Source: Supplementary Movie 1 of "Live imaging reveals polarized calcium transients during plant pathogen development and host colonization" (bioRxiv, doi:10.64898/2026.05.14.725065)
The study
The authors put a genetically encoded calcium sensor, MatryoshCaMP8s, into the oomycete plant pathogen Phytophthora palmivora and film living cells at several stages before and during early plant infection.

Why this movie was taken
It looks at calcium in sporangia, the sacs in which swimming zoospores form and from which they are released. Detached sporangia of a reporter line (probably line #6, the one mainly used) were kept in water; the text describes no added drug or cold shock for this experiment. Four panels show the same confocal field: top left jGCaMP8s (grey, brighter when calcium rises), top right mScarlet-I (grey, calcium-insensitive reference), bottom left bright field, bottom right the jGCaMP8s/mScarlet-I ratio (magma colours, dark purple low to pale yellow high, relative values scaled for display). The ratio is meant to correct for differences in reporter amount and cell shape. The printed clock runs from 0 to 286.9 s. Scale bar 10 µm.

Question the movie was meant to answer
Does the calcium signal in sporangia vary over time or between regions around the period of zoospore release, and if so, when and where?

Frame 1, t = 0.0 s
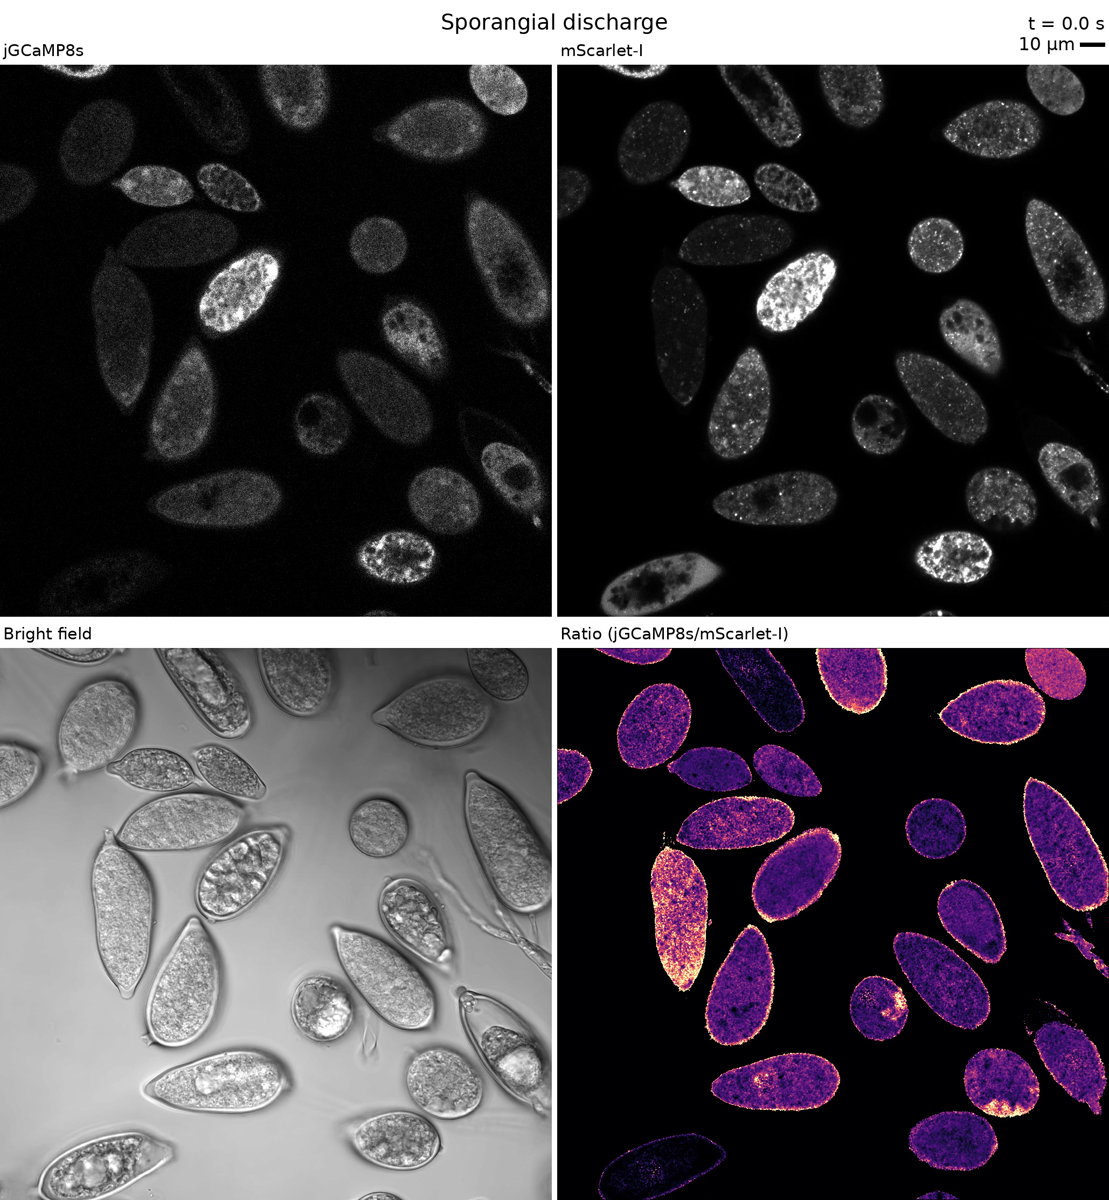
Each sporangium of *P. palmivora* is a walled, multinucleate sac with an apical papilla. In water, and classically after chilling, oomycete sporangia divide their cytoplasm into uninucleate zoospores by extending membranes between the nuclei; the papilla then opens and the spores swim out. In related *Phytophthora* species, calcium changes accompany cleavage and discharge, so this experiment asks when and where cytosolic calcium rises here, without an added trigger.

At the start, the population is mixed and nothing is discharging: no free zoospores or emptying sacs are visible. Most sporangia hold finely granular, apparently uncleaved cytoplasm with a low to moderate ratio. One near the centre-left is packed with lumpy compartments; these may be forming zoospores, although vacuolation could look similar. Its strong jGCaMP8s signal is matched by mScarlet-I, so it mostly carries more reporter and its interior ratio is unremarkable. Its elongated neighbour has the highest overall ratio, suggesting elevated calcium, but both reporters are faint there, making that estimate less certain. A few sporangia have vacuolated or shrunken contents, and two show mScarlet-I with little jGCaMP8s; these are possibly unhealthy. Many have a high-ratio rim, which could be cortical calcium or an edge effect where reference signal is weak.

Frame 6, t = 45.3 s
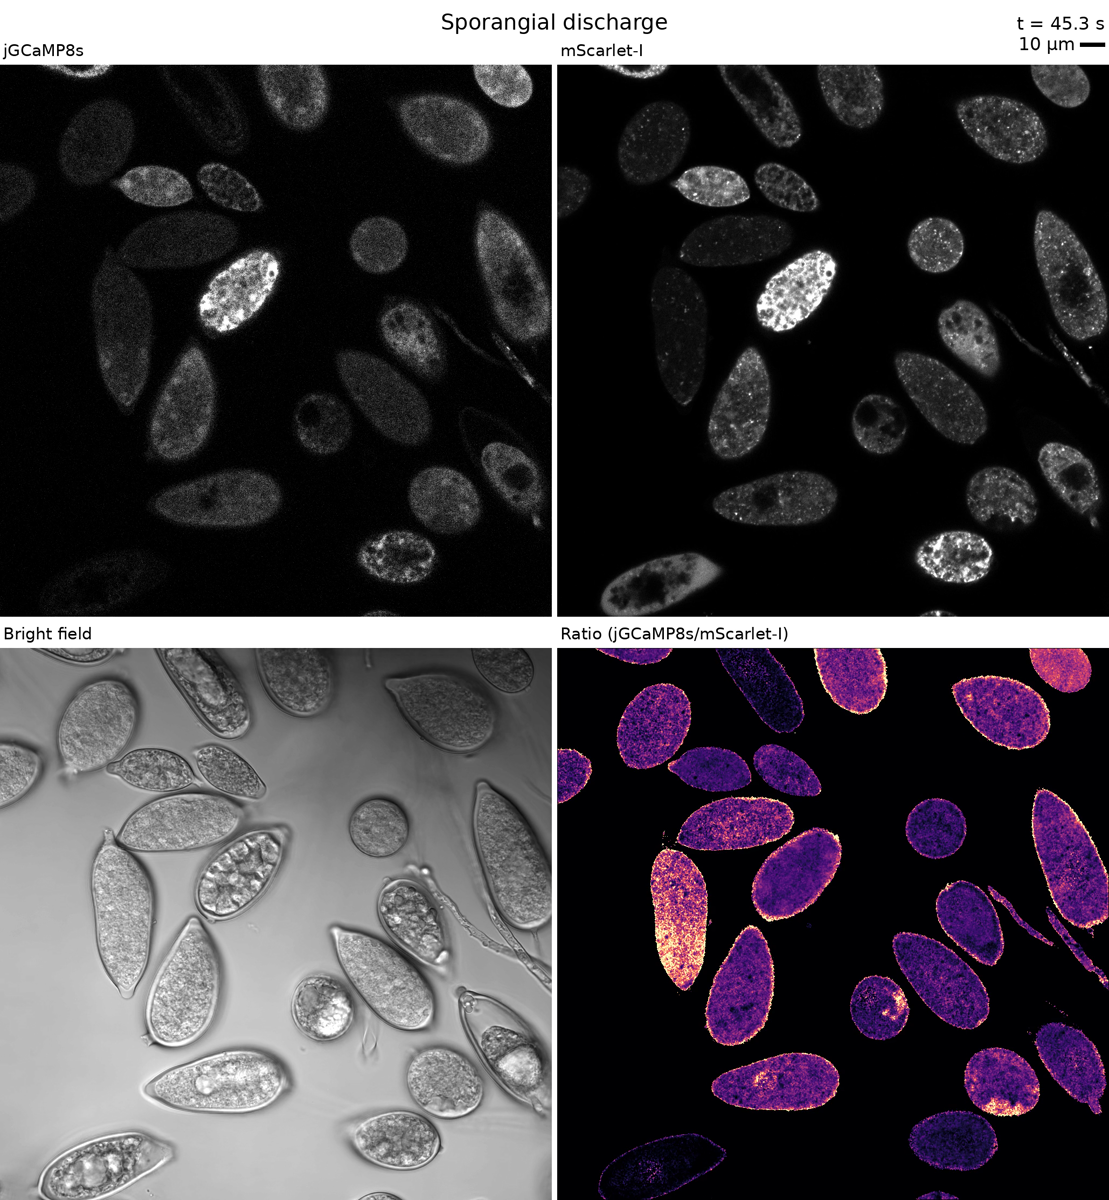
The elongated sporangium fires a brief regional calcium transient. Its domed, clear end is probably the papilla and the narrow stalk at the other end the pedicel. The papilla end has the higher ratio at first. At about 30 s the pedicel end, nearest the neighbouring sporangium, jumps: jGCaMP8s rises about 1.6-fold while mScarlet-I does not change, and the papilla end dips slightly. By 45 s the pedicel end is back to its starting level and the papilla end has partly recovered. The outline barely moves, so calcium entry or store release, then pumping back out, is the likeliest cause.

The lumpy sporangium's compartments have rearranged and become more sharply outlined. That favours zoospores separating and jostling, though shifting vacuoles remain possible. Its interior ratio is slightly raised around 30 s but soon returns, too little to call a pulse.

The large sporangium at the field edge, with its papilla pointing inward, also shows a weak regional rise at 45 s, mainly along one flank, with mScarlet-I unchanged. Most others hold steady, so calcium is not changing in step across the population. None has discharged.

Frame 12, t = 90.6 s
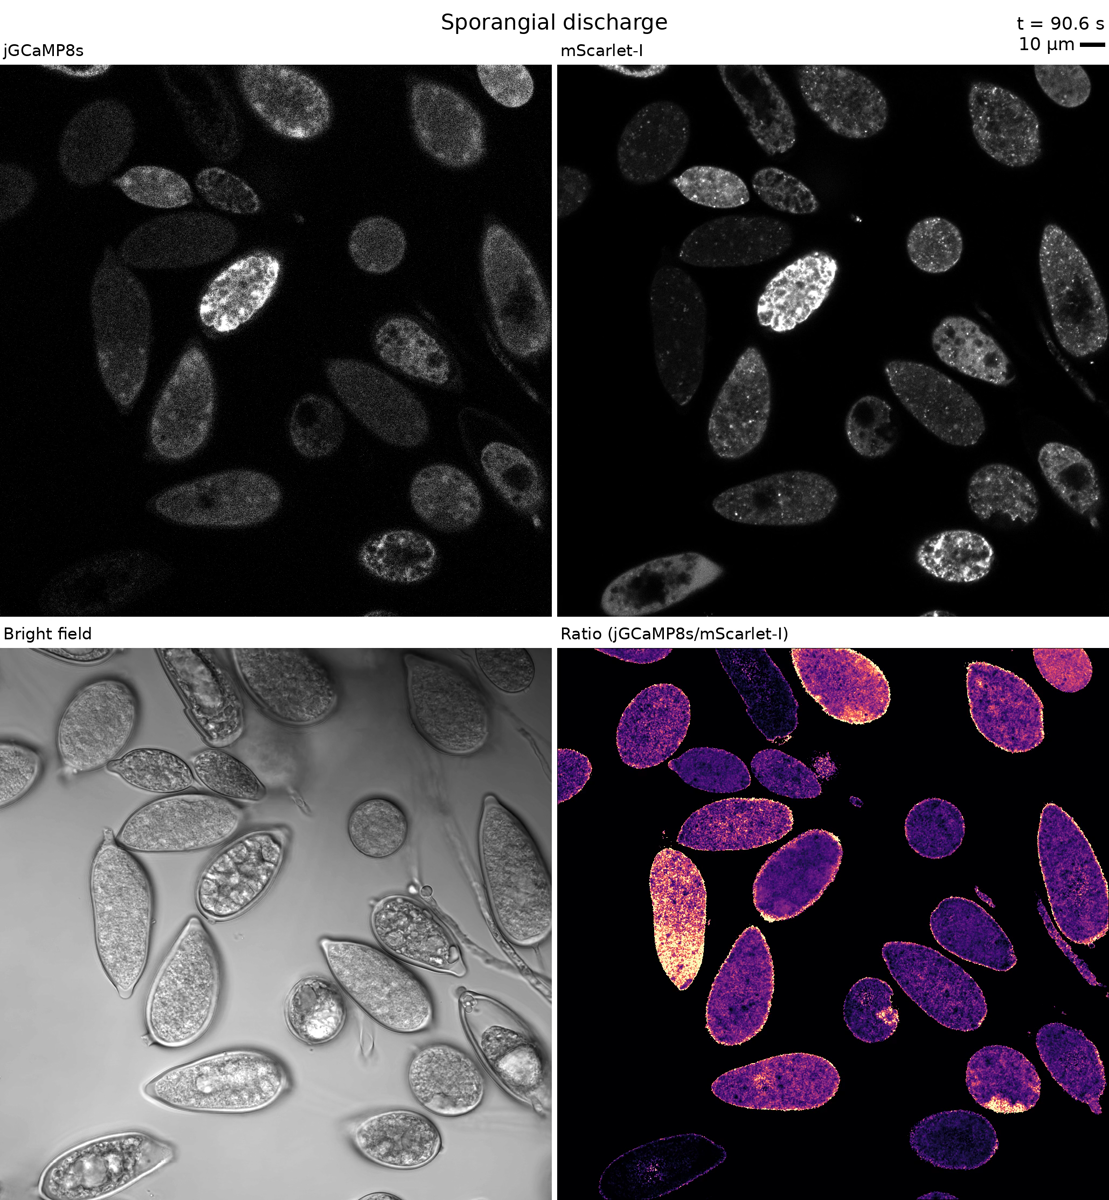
Another sporangium raises its calcium: the oval one lying partly outside the field, beside the dim, shrunken cell. A small high-ratio patch appears at its margin by about 75 s, and by 90 s a broader region at its nearer end is raised. Its interior jGCaMP8s climbs by roughly 30% between 60 and 90 s while mScarlet-I barely changes. Although the cell is turning and sliding into view, a different optical section should change both reporters, so local calcium entry or store release is the likelier cause.

The elongated sporangium keeps its end-to-end gradient, and the papilla end reaches its highest jGCaMP8s level so far at 90 s. The pedicel half stays near its starting level; its ratio creeps up only because mScarlet-I is fading, probably by bleaching, as it does in sporangia across the field.

Compartments in the lumpy sporangium keep shifting while its interior ratio stays low apart from a slight, brief rise at 75 s, so this movement needs no large sustained calcium rise. Faint material, one patch roughly zoospore-sized, appears near the small sporangia, but no sporangium has visibly emptied; drifting debris is the likelier source.

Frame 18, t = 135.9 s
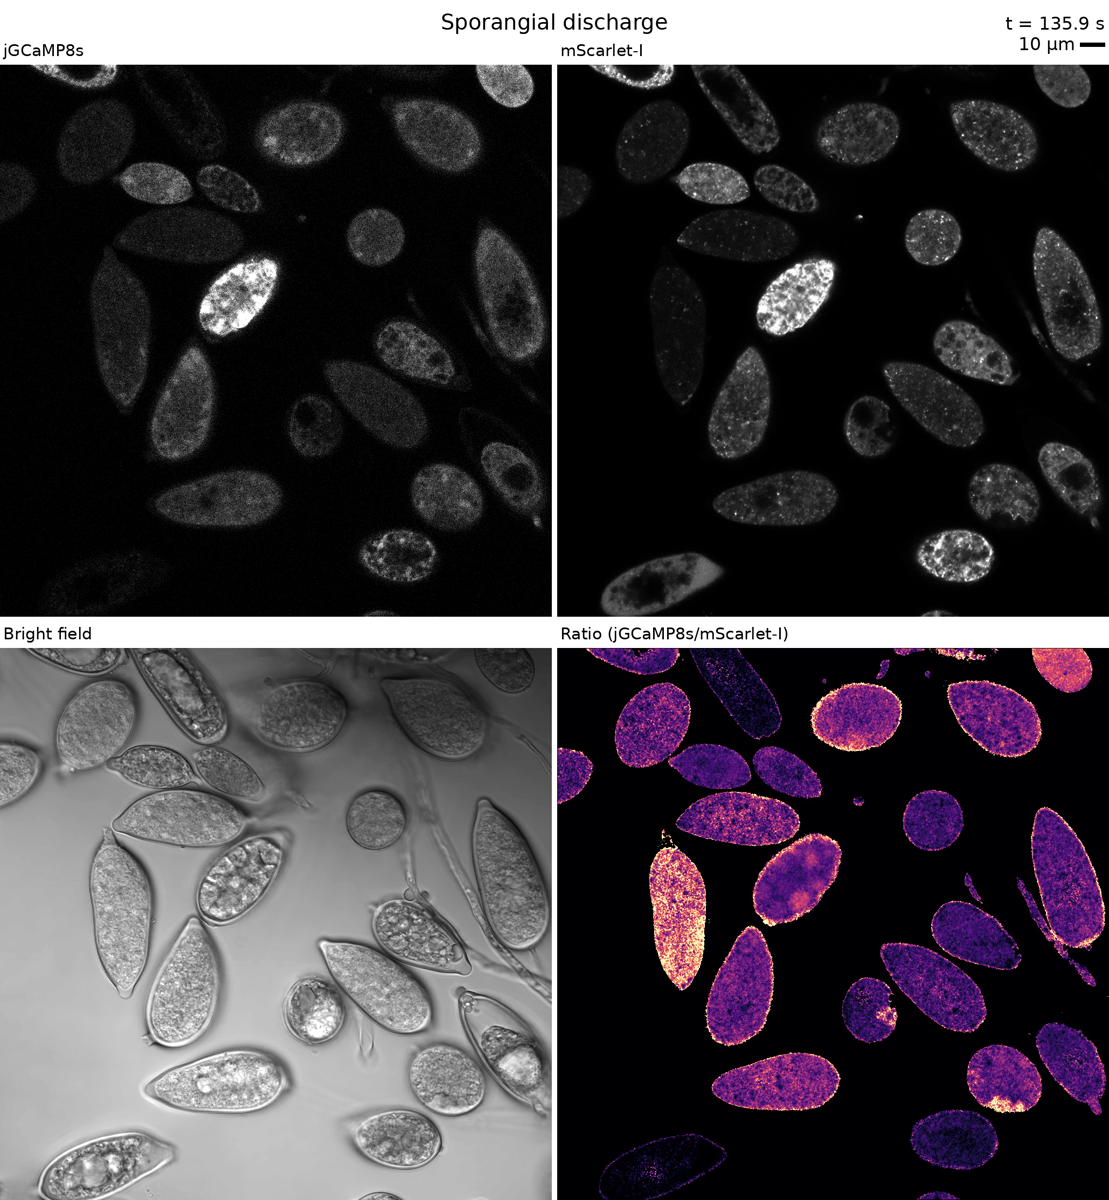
The lumpy sporangium now shows its first convincing calcium changes, confined to parts of its interior. By about 106 s a patch near one side rises, by 121 s it has mostly faded, and by 136 s several separate patches are raised, together covering about a third of the interior. In the strongest, about 7–8 µm across, jGCaMP8s brightens about 1.6-fold with no change in mScarlet-I, so moving or more abundant reporter is unlikely to explain it. The simplest reading is that the cytoplasm is already cleaved and individual zoospores pulse independently, since a shared cytoplasm would tend to spread the signal. Membranes are not resolved, however, so local release within uncleaved cytoplasm remains possible. No release is visible, so these would be pre-discharge signals.

The elongated sporangium loses part of its end-to-end gradient because jGCaMP8s falls at the papilla end. The middle brightens briefly at 121 s, but the pedicel half is near its starting level at 136 s; its ratio looks raised because mScarlet-I has faded. In the oval cell that slid into view, the earlier rise is gone by 106 s, again without a matching mScarlet-I change, and a weaker marginal patch appears at 136 s.

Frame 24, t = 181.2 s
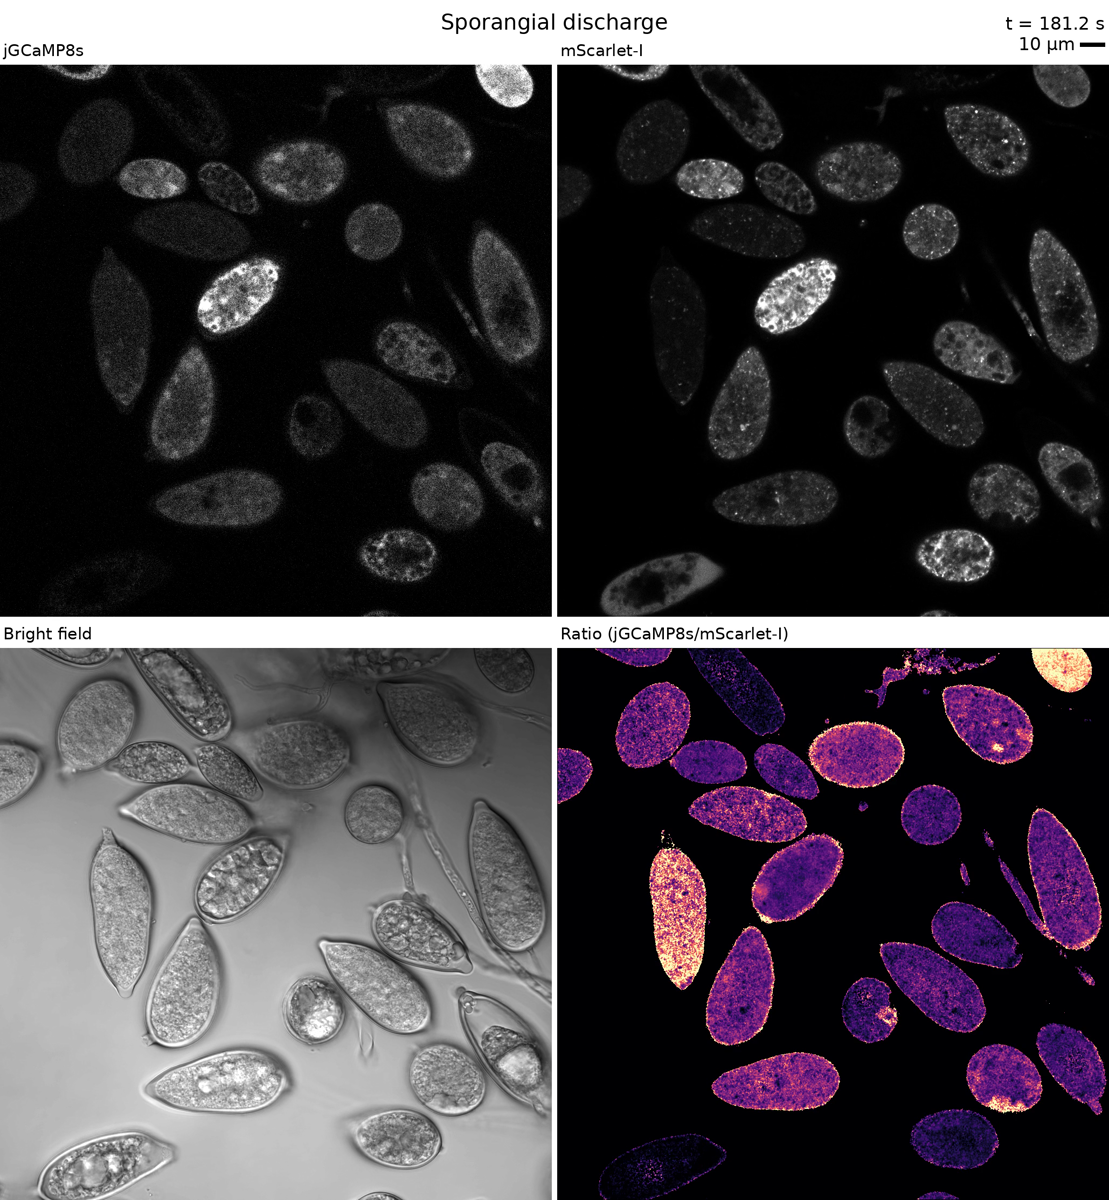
Calcium activity now appears in more sporangia, each on its own schedule. The one lying in the corner, beyond the papillate cell, creeps up slightly by 166 s, then jumps across its whole visible cytoplasm by 181 s. jGCaMP8s brightens by about 40% in that step while mScarlet-I barely changes, so this is a strong candidate for a cell-wide calcium rise. Its papillate neighbour instead fires a regional pulse: by 151 s the half away from its pointed end rises, and by 166 s this has collapsed to a small hotspot that persists, suggesting local entry or store release followed by clearance.

In the lumpy sporangium the earlier patches fade by 151 s, and a small one appears at one end by 181 s. Reporter also outlines small dark-centred rings about 3 µm across. Some appear in one sample and are filled in the next, as one did near the papilla at 45 s. This fits filling and emptying of water expulsion vacuoles, organelles known from *Phytophthora* zoospores [PMC7409359], and so is compatible with completed cleavage, though other vacuoles cannot be excluded. The elongated sporangium shows no new pulse; its more even high ratio partly reflects fading mScarlet-I. Nothing visibly discharges, so none of these rises can yet be tied to release.

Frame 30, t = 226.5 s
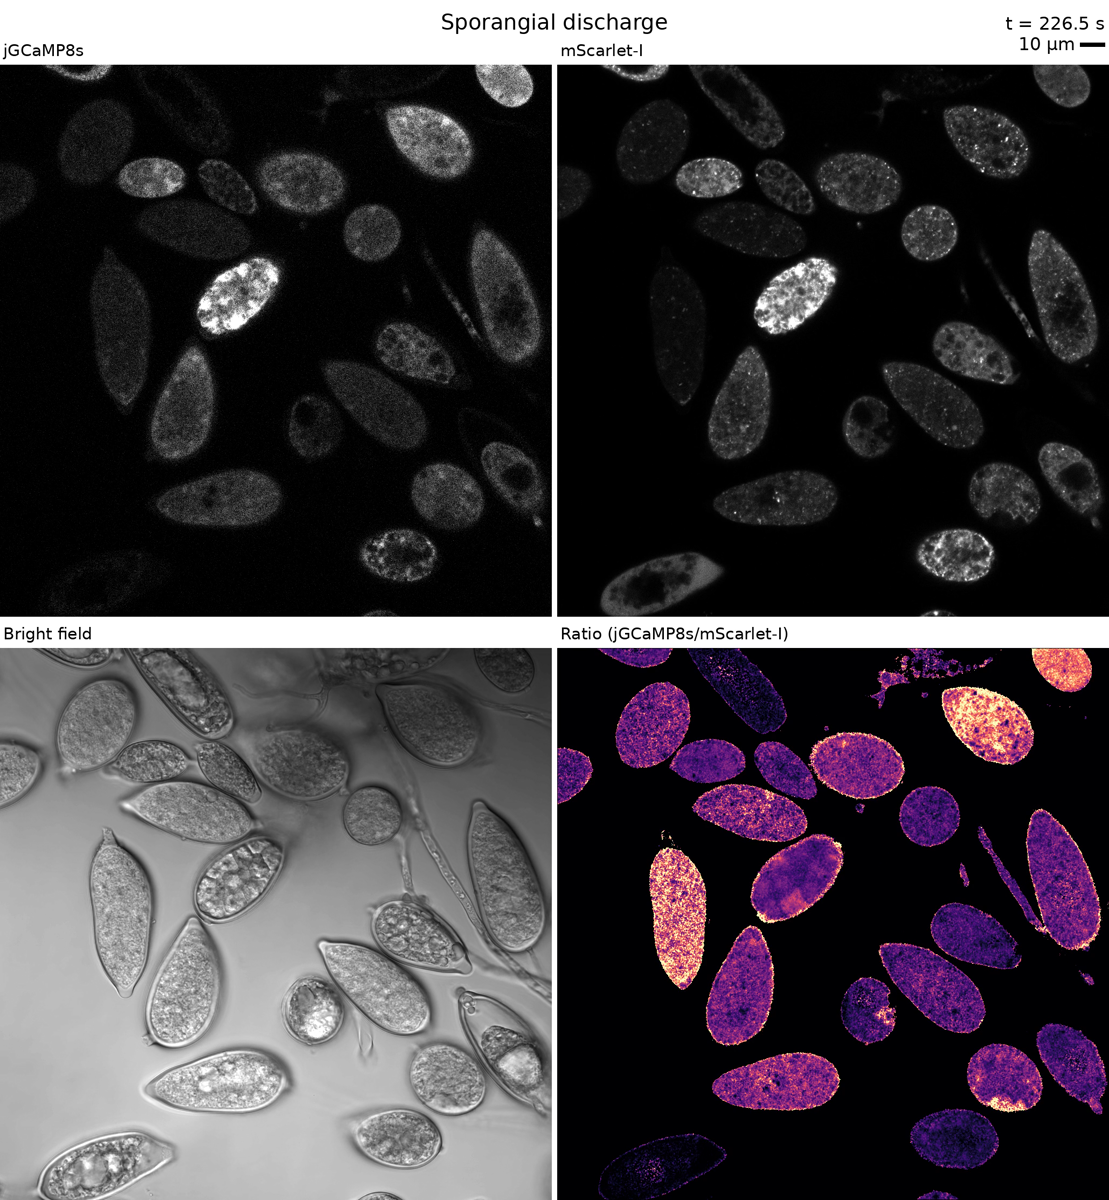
The papillate sporangium now shows the clearest cell-wide calcium rise so far. Only its small hotspot is active until about 211 s; by 226 s the ratio is high throughout. jGCaMP8s doubles while mScarlet-I and the outline barely change, so calcium entry or store release is likelier than movement. The hotspot may have seeded a wave, but no spreading front is caught. The papilla stays closed, so the rise is not yet linked to discharge.

Its corner neighbour, at its peak at 181 s, is back to its starting jGCaMP8s level by 196 s, consistent with a spike and essentially complete clearance; its ratio still looks raised because mScarlet-I has faded. It then climbs modestly again by 226 s. The two cells' large rises are offset in time, and most others stay quiet, arguing against a shared trigger.

In the lumpy sporangium, patches strengthen along one side by 211 s, then mostly fade, leaving one. That patch is about 7–9 µm wide and fairly sharp-edged, on the scale of one of the bright-field facets, which favours separate zoospores signalling independently, though membranes remain unresolved. The elongated sporangium shows no new pulse, and its jGCaMP8s gradient has weakened further.

